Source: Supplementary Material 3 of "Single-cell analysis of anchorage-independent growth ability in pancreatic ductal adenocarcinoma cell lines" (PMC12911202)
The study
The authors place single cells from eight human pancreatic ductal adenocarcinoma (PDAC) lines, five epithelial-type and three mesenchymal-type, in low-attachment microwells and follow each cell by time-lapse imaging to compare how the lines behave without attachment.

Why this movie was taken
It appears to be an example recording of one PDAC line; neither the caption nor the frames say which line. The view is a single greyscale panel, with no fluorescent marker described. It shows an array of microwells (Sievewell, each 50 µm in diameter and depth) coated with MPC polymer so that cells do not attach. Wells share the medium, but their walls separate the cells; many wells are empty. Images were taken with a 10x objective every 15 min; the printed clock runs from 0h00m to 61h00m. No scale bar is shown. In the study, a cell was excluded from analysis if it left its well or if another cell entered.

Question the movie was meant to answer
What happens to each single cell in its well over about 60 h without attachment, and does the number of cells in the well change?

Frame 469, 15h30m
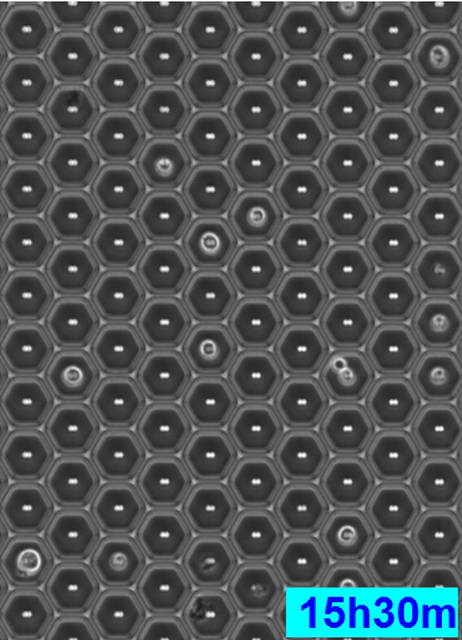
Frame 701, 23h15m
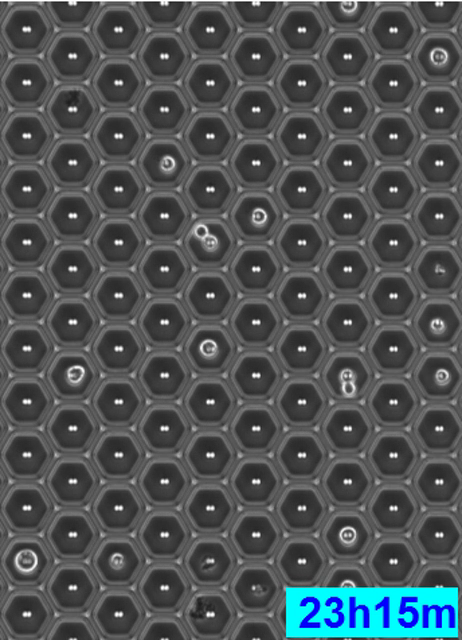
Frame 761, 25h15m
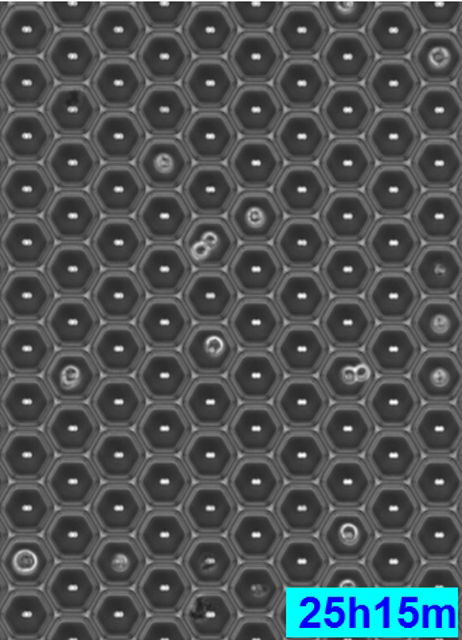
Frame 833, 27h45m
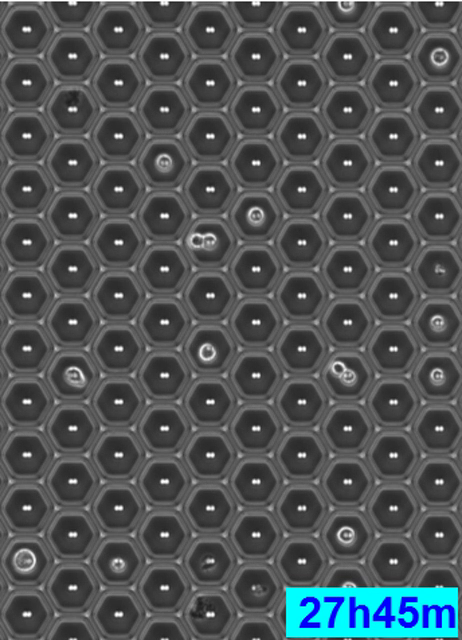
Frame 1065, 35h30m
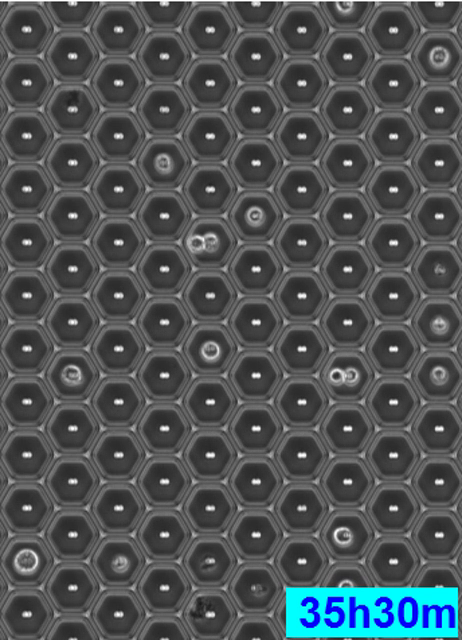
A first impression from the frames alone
A detached cell furrows, re-merges into one body, survives about 44 h and then ruptures. Seen: one round body becomes two rounded lobes at about 10h00m. The lobes merge by 11h00m and are compact by 12h45m. The cell keeps a smooth rim at least as wide as before furrowing, with no second division seen, loses that rim between 55h15m and 55h30m, and becomes a ragged mass that shrinks to a remnant by 60h15m. Known: detached cells can regress their furrow because finishing cytokinesis needs integrin signals (PMC3741384). Inference: loss of anchorage may make a binucleate tetraploid cell that neither cycles nor dies promptly, so an endpoint count of 'one cell' would hide a mitotic failure. A link between the failure and the late death, for example through a p53/Hippo tetraploidy response or centrosome stress, is speculative and rests on one cell. This cell was also the slowest to settle from its wall (about 7h30m), so it may have been unusual from the start.

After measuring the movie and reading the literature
A detached cancer cell un-divides, later ruptures
One pancreatic cancer cell held without attachment began to pinch in two, went back to a single round cell within one to three hours, stayed that way without growing or dividing for about 43 hours, and then broke up.

A cell that starts to divide without anything to hold on to may fail at the last step and become one cell again. In this movie 1 of 4 cells seen to furrow did so. The line is PK-45P (field matched to Fig. 1). Nuclei, the role of anchorage and the cause of death cannot be tested here: there is no DNA label, attached control or death stain.

The cell reached the well centre by about 7h45m as a smooth round body. At 10h00m it became two lobes within one 15 min step. By 11h00m it was one elongated body, compact by about 12h45m. It kept its pre-furrow size (area 510 px before, 523 then 496 after) and was round in all 171 images until 55h. Between 55h15m and 55h30m the rim vanished and the contents spread.

The three other furrowing cells are controls. They stayed as pairs; their area rose to 640-700 px and none of 381 later images looked round. One daughter covers about 306-374 px, so the target is too large to be one daughter hiding another. Against this reading, its furrow was shallow (AR 1.38, not 1.6), and an automatic test separated the lobes in only 1 of 4 images. Non-mitotic constriction is therefore the main rival; another cell had an irregular outline for 13 h and recovered. I put furrow regression at about 75%.

Related events occur in 2 of 5 other movies, one cell each. In MOESM5 a cell furrows, re-rounds for about 3 h, then lengthens again; it appears to be the paper's arrowed PK-1 dividing example. In MOESM9 a pair becomes one body after 13 h, by regression, engulfment or loss; 3 of 3 other pairs there did not. A final cell count could thus hide such events, but no rate can be given.

The causal story is weaker. Most furrowing cells succeeded under the same conditions. The link between failed division and rupture 44 h later rests on one cell, and a MOESM5 cell not seen to furrow also lysed. The p53, Hippo and centrosome ideas are untested.

The paper counts cells at 60 h and does not mention failed cytokinesis. Cytokinesis defects on detachment are known, but the fibroblast studies report two-lobed cells that persist in suspension and regress mainly after re-adhesion, so the first reader's citation is only an approximate match. What is left as new is one detached pancreatic cancer cell that regressed without re-adhesion. A nuclear and membrane label, with attached controls, would settle it.

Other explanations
1. Non-mitotic constriction or blebbing: about 16%. For: shallow furrow; main well 5 had an irregular, budding outline at 22-35.5 h and then rounded; MOESM5 well 0 changes shape repeatedly. Against: similar lobes appearing abruptly from a smooth round cell.
2. Completed daughters stacked along the optical axis: about 4%. Against: size, constant roundness, behaviour of 3 control pairs.
3. Completed division, then daughter fusion or engulfment (entosis): about 4%. Against: only about 1 h between furrow and merging, no cell-in-cell outline resolved. For the MOESM9 merger this, or loss of one daughter, stays open.
4. Imaging artefact (focus, splice, drift): <1%.
5. For the death only: rupture unrelated to the furrow, at least as likely as a causal link.

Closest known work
Nearest opened: PMC6702736 (passages read). Detached BJ and BJ-LT fibroblasts stay two-lobed for 25 h, septin suppresses furrow regression, and some regress after re-adhesion; Ras-transformed cells divide in suspension. Same: a late cytokinesis defect on detachment. Left as new: regression within 1-3 h with no re-adhesion seen, in one pancreatic cancer cell, with about 43 h of survival.
PMC3741384 (passages read): detached cells stall near abscission; binucleate cells arise when the constriction is lost on RE-ATTACHMENT (~19%). The first reader's citation therefore does not show regression in suspension.
PMC12191188 (passages read): marrow stem cells mostly divide in suspension; a minority are binucleate on replating.
PMC4669778 (passages read): detached mammary cells die by non-apoptotic routes including entosis and necrosis; relevant to late rupture.
Not opened, abstract or title only: PMC5735089 (detached Dictyostelium furrow but fail abscission), PMC5505699 (mitotic entosis), PMC554097 (no tetraploidy checkpoint as such).

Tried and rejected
Vertical stacking: rejected by size and roundness against 3 control pairs. Focus or splice artefact: rejected. Main well 5 as a second regression: not accepted; irregular budding, no clear equal lobes. MOESM7 well 1 as a regression: rejected, it starts with more than one body. Rupture as specific to failed division: not supported. Slow settling as sufficient cause of death: not supported. Two-lobe watershed on the target: positive in only 1 of 4 furrow images, which counts against. The first residual script returned nothing and was replaced.

